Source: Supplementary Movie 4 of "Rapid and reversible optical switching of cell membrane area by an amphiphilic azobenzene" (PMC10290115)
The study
The authors add a light-switchable amphiphilic azobenzene, Azo-SO3H, to living mammalian cells and test whether it acts on the plasma membrane and on cell shape. Human red blood cells, freshly taken from a finger prick, are the main model; some are held by micropipette aspiration so that small membrane movements can be followed.

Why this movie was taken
It documents the capture step that comes before the aspiration measurements. Unlabelled red blood cells lie in medium with Azo-SO3H in an open dish. A glass micropipette (inner tip diameter about 2.1 µm, casein-passivated), connected to a height-adjustable water reservoir that sets the suction, is used to catch one cell. Single greyscale transmitted-light view, no fluorescent marker; other cells lie nearby. The printed clock runs from 0.0 to 4.0 s over 21 frames, about 0.2 s apart if evenly spaced. No scale bar; no switching of the light is stated for this movie.

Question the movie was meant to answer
What shape does a red blood cell exposed to Azo-SO3H have before, during and after capture by the micropipette?

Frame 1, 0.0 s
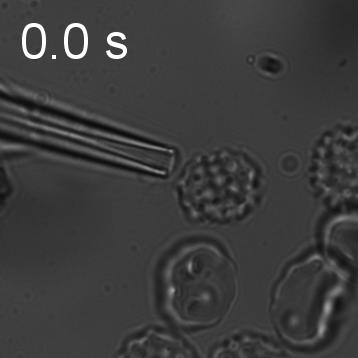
The red blood cell has no nucleus, so its shape is set by its membrane: a lipid bilayer pinned to an elastic spectrin-actin network and enclosing haemoglobin solution. A normal discocyte carries more membrane than a sphere of its volume needs, which lets it deform easily. In the bilayer-couple view, known from other amphiphiles, molecules that expand the outer leaflet relative to the inner one make the membrane bud outward, while the stretched spectrin resists and limits the buds to short spicules. Azo-SO3H, with its negatively charged head, probably sits mainly in the outer leaflet; anionic amphiphiles are known to crenate red cells (PMC6474605).

The target cell is still free beside the open pipette tip, with no membrane tongue inside. It is a crenated echinocyte, rounded and covered with closely spaced short bumps over its face and rim. This suggests an expanded outer leaflet and excess area held in spicules. Several neighbours are also crenated, but at least two are smoother, with folds or dimples, so the response varies between cells. Nearby glass, high pH or ATP loss can also crenate red cells (PMC6474605), so this frame alone cannot assign the cause. In the paper's movie of Azo-SO3H being added, however, most cells are smooth discs before addition and the in-focus cells afterwards are largely crenated, which makes Azo-SO3H the likeliest cause here too.

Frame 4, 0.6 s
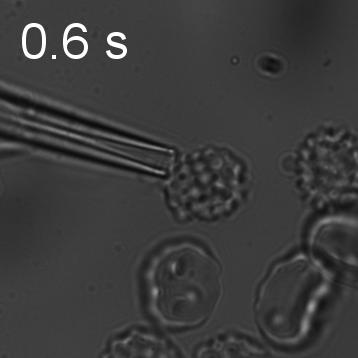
The red cell has been brought to the pipette mouth but has not yet yielded to it. For the first 0.4 s nothing moves much. Then the target and its neighbours shift the same way toward the stationary glass, so the dish was moved and the cell did not travel by itself or by suction alone. The target travels about 0.2 µm less than its neighbours and turns by about 3°, so its near rim is probably already pressing on the tip. No membrane tongue is visible in the bore. Either the suction is still too weak or the mouth is not sealed, since medium leaking around a bumpy rim would lower the pressure difference across the membrane.

The echinocyte keeps its rounded outline and a very similar arrangement of bumps, with no obvious flattening. The spicules therefore survive transport and this light first contact, which fits a shape held by bilayer curvature and spectrin elasticity. Crenation preceded contact with this pipette, so the pipette did not cause it. The smoother neighbours also keep their shapes.

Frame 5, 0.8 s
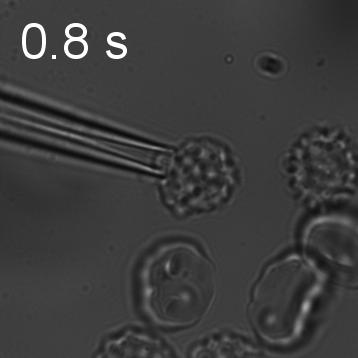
The suction now takes hold, and the red cell probably begins to yield at the mouth. Between 0.6 and 0.8 s the neighbours slide only sideways with the dish, while the target also moves about 0.7 µm across that direction, toward the pipette's axis, and rolls by about 12°. Its free neighbours do neither, so the motion is not the dish's. It fits inflow and contact forces at the rim turning the cell as they centre it on the opening. A faint rounded contour has appeared just inside the bore, reaching a little over half a bore width. It is probably the first membrane tongue, although one or two spicules drawn in, or overlap of the rim with the glass, could look similar.

If it is a tongue, the membrane is starting to seal the mouth, so more of the suction acts across it. The outer body remains a rounded, fully bumpy echinocyte, and much the same pattern of bumps can be recognised after the roll. So small a tongue needs little area, and tension has not yet visibly unfolded the remaining spicules. The free crenated and smoother neighbours keep their shapes, so the change is local to the captured cell.

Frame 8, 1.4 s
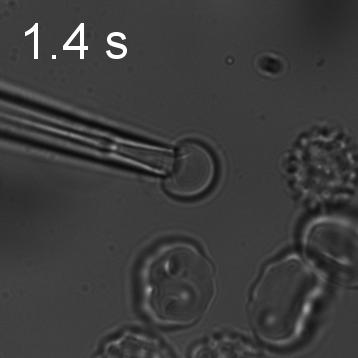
The red cell is now drawing its stored surface into the pipette. The faint contour at 0.8 s was indeed a membrane tongue: it lengthens steadily to about two and a half bore widths by 1.4 s, roughly 5 µm if the bore is 2.1 µm.

Meanwhile the outer body loses its spicules. At 1.0 s they have given way to coarser folds, by 1.2 s the body is a smooth, partly flattened cap creased near the mouth, and by 1.4 s it is smaller, rounder and nearly crease-free. The bumps disappear even far from the glass, so tension probably spreads across the whole membrane, pulling spicules flat while the spectrin network deforms and haemoglobin solution enters the tongue. Shedding of spicules as vesicles could also smooth the cell, but none are seen.

Free echinocytes stay sharply crenated, so neither refocusing nor a bath-wide change explains this. Azo-SO3H need not have left the membrane: tension could simply be overriding its curvature effect.

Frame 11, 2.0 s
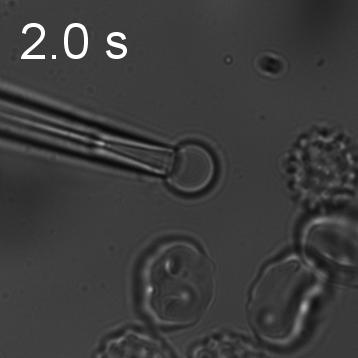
The captured red cell is approaching a mechanical limit as its readily available surface is used up. The membrane tongue still advances, but over half its gain comes between 1.4 and 1.6 s, and the next two steps are much smaller. By 2.0 s it is about three bore widths long, roughly 6 µm if the bore is 2.1 µm.

The outer body loses its last crease at the mouth and its lopsided bulge, becoming a smaller, smooth, nearly spherical cap centred on the opening. A sphere encloses its volume with the least area, so little slack remains. In other red-cell studies, the spectrin network shears easily while the bilayer strongly resists area expansion. Rising tension therefore probably brakes the tongue, although viscous drag or the bore's shape could also slow it.

No spicules return to the captured cell, while its crenated and folded neighbours keep their shapes, so the smoothing stays confined to the membrane under suction.

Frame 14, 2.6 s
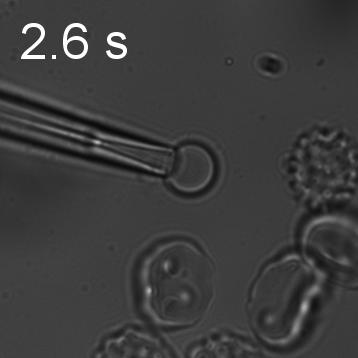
The captured red cell has almost come to rest, with suction now nearly balanced by tension in its smoothed membrane. The tongue tip still creeps inward, but gains only about 0.15 bore width in 0.6 s, roughly 0.3 µm if the bore is 2.1 µm. The outer cap stays smooth and nearly spherical, with no visible shrinkage. Such a short advance would move so little haemoglobin solution that the cap's diameter need change by only about 1%.

This strengthens the view that little slack remains. In other studies, sheared red cells relax within about 0.1–0.3 s, so elastic recoil alone should already have finished. Slow pulling out of residual folds, spectrin rearrangement, drag along the glass or drifting suction could explain the creep.

The crenated neighbour keeps its spicules. Dimples in the folded free cell shift slightly, probably from membrane fluctuation or a small tilt, without a change in its overall shape.

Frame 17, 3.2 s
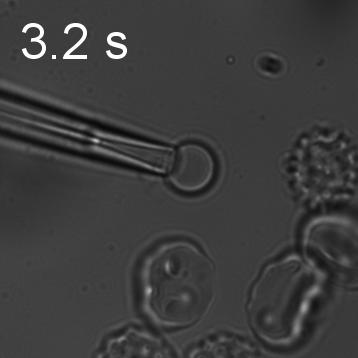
The captured red cell now holds its overall shape, but it has not fully come to rest. Measured against the pipette mouth, its tongue tip gains about 0.08 bore width in 0.6 s, roughly 0.16 µm if the bore is 2.1 µm, so the creep has slowed to about 0.27 µm/s without stopping. The pipette starts to shift slightly at the end of this interval, but sideways, so it does not account for the advance along the bore. Suction and membrane tension are therefore close to balance, while something slow still gives: spectrin rearrangement, last residual folds, loss of cell water and slowly drifting suction all remain possible.

The outer cap stays smooth and near-spherical, with no returning spicules and no sign of lysis or detachment, so the membrane is bearing this load.

The folded free neighbour's dimples vary a little from one moment to the next, as they have since the start, with no lasting change and an unchanged outline. Its membrane is probably still slack enough to bend with little cost, whereas the captured cell's is pulled taut. Slight tilting of that neighbour could look similar. The crenated neighbour keeps its spicules.

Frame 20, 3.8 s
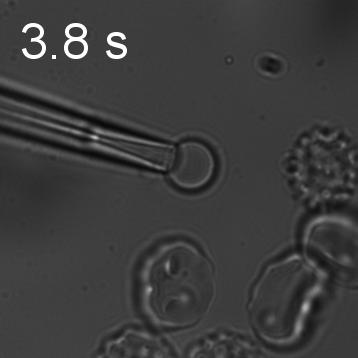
The captured red cell is still drawing in membrane very slowly, so it is near mechanical balance but not at a true standstill. Measured against the mouth, the tongue lengthens by about 0.14 µm in this 0.6 s, hardly slower than in the interval before. The outer cap stays smooth and near-spherical, and so small an advance should change its size by well under 1%, too little to see.

A process that was simply running out of slack would be expected to keep slowing. A nearly constant creep fits better with slowly rising suction, gradual water loss or slow yielding of the spectrin network, which the movie cannot tell apart. In other work red cells recover elastically in about 0.1 s, but remodel their whole skeleton only over minutes of loading (PMC5324053).

The pipette drifts slightly sideways while the free neighbours stay in place, and the cap and tongue move with it as one unit. The seal therefore holds through this small movement, with no slipping or sign of lysis.

Free echinocytes remain crenated in the same bath, so sustained tension probably keeps the captured cell smooth, not loss of whatever caused crenation. Whether spicules would return is untested, because suction is never visibly released. Such a taut state makes the tongue a sensitive gauge of membrane area or stiffness, provided this background creep is allowed for.

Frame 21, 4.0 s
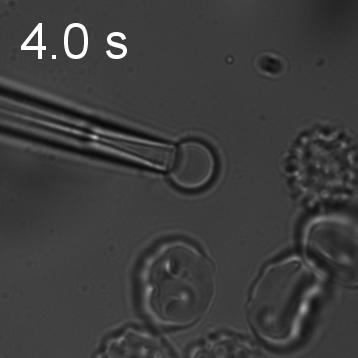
The captured red cell stays taut and smooth to the end of the movie, close to mechanical balance but with the slow creep unbroken. Over this last 0.2 s its tongue tip gains only about 0.05 µm, at the limit of what can be measured but in line with the preceding second, and its outer cap stays smooth and near-spherical. The folded free neighbours show only faint contour changes, too small to call a response, and the visible free echinocytes keep their spicules.

For this cell, the answer is therefore a crenated echinocyte before capture, rapid loss of spicules as the tongue enters, between 0.8 and 1.2 s, with the cap rounding up by about 1.6 s, then a taut sphere-like cap with a tongue a little over three bore widths long. The spicules behaved as membrane that tension can recover, probably by flattening them. This movie shows neither an untreated cell nor release from suction, so by itself it cannot establish that Azo-SO3H caused the crenation, or whether the smoothing by suction is reversible.

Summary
A red blood cell can deform because an elastic spectrin network supports a fluid bilayer enclosing more area than its volume needs. At 0.0 s the target is a crenated echinocyte, covered in spicules that probably reflect an expanded outer leaflet resisted by spectrin. Dish movement brings it to the pipette by about 0.6 s without smoothing it. At 0.8 s it has rolled by about 12° toward the pipette's axis and a first short tongue enters the bore, the body still spiculated. Spicules give way to folds by 1.0 s and a smooth cap by 1.2 s, probably because tension spreads across the whole membrane and pulls its slack out. Haemoglobin solution must enter with the tongue, which is about two and a half bore widths long at 1.4 s and three at 2.0 s. Advance then slows sharply as the cap becomes nearly spherical, probably because the bilayer strongly resists area expansion. It does not stop: from about 2.6 to 4.0 s the tongue still creeps in at roughly 0.25 µm/s, so suction and tension are close to balance but not at a measured standstill. Uncaptured echinocytes remain crenated, so the smoothing is local to the captured cell.

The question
The movie clearly answers what shape this cell has at each stage. Before capture it is an echinocyte with a rounded outline and many short spicules (0.0 s). At first entry it keeps them while a small tongue forms (0.8 s). During capture the spicules give way to folds and then smooth membrane (1.0–1.4 s). Afterwards it has a taut, nearly spherical outer cap with a tongue about three bore widths long (2.0, 3.2 and 4.0 s). The movie only partly addresses exposed red cells generally, since one cell is captured and some neighbours are folded, not crenated. It has no untreated control or release from suction, so alone it establishes neither Azo-SO3H's role nor whether suction's smoothing reverses. Companion movies of the paper help with the first point. Red cells are mostly smooth discs before Azo-SO3H is added and largely crenated afterwards, although not the same cells are followed. In another, many crenated cells smooth under UV and crenate again under visible light, which links their spicules to the state of the molecule.

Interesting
1. The echinocyte was probably flatter than its round outline suggests. A full sphere of its width, about 7 µm, would hold about 180 fL, roughly twice a normal human red cell, and the final cap plus tongue hold far less. Unfolding spicules may therefore not be the only area reserve. Fairly sure, though spicules widen the outline and water loss could contribute. Test with three-dimensional imaging or haemoglobin absorbance before and after capture.

2. Crenated and dimpled cells share one bath, suggesting differences in Azo-SO3H uptake, cell age or local surface contact. Cells also differ in the companion light-switching movie, where some stay crenated under UV while others smooth. The variation is clear, its cause unknown. Test by following the same cells through addition, with density-sorted cells.

3. The tongue creeps after its main advance, slowing until about 2.6 s and then at a nearly constant speed to the end, far longer than the elastic recovery of about 0.1 s known for red cells (PMC5324053). Steadiness argues against residual folds simply running out and fits drifting suction, water loss or slow spectrin yielding. The creep is clear, its cause is not. Test with calibrated pressure steps and release, with and without Azo-SO3H, also checking whether spicules return.

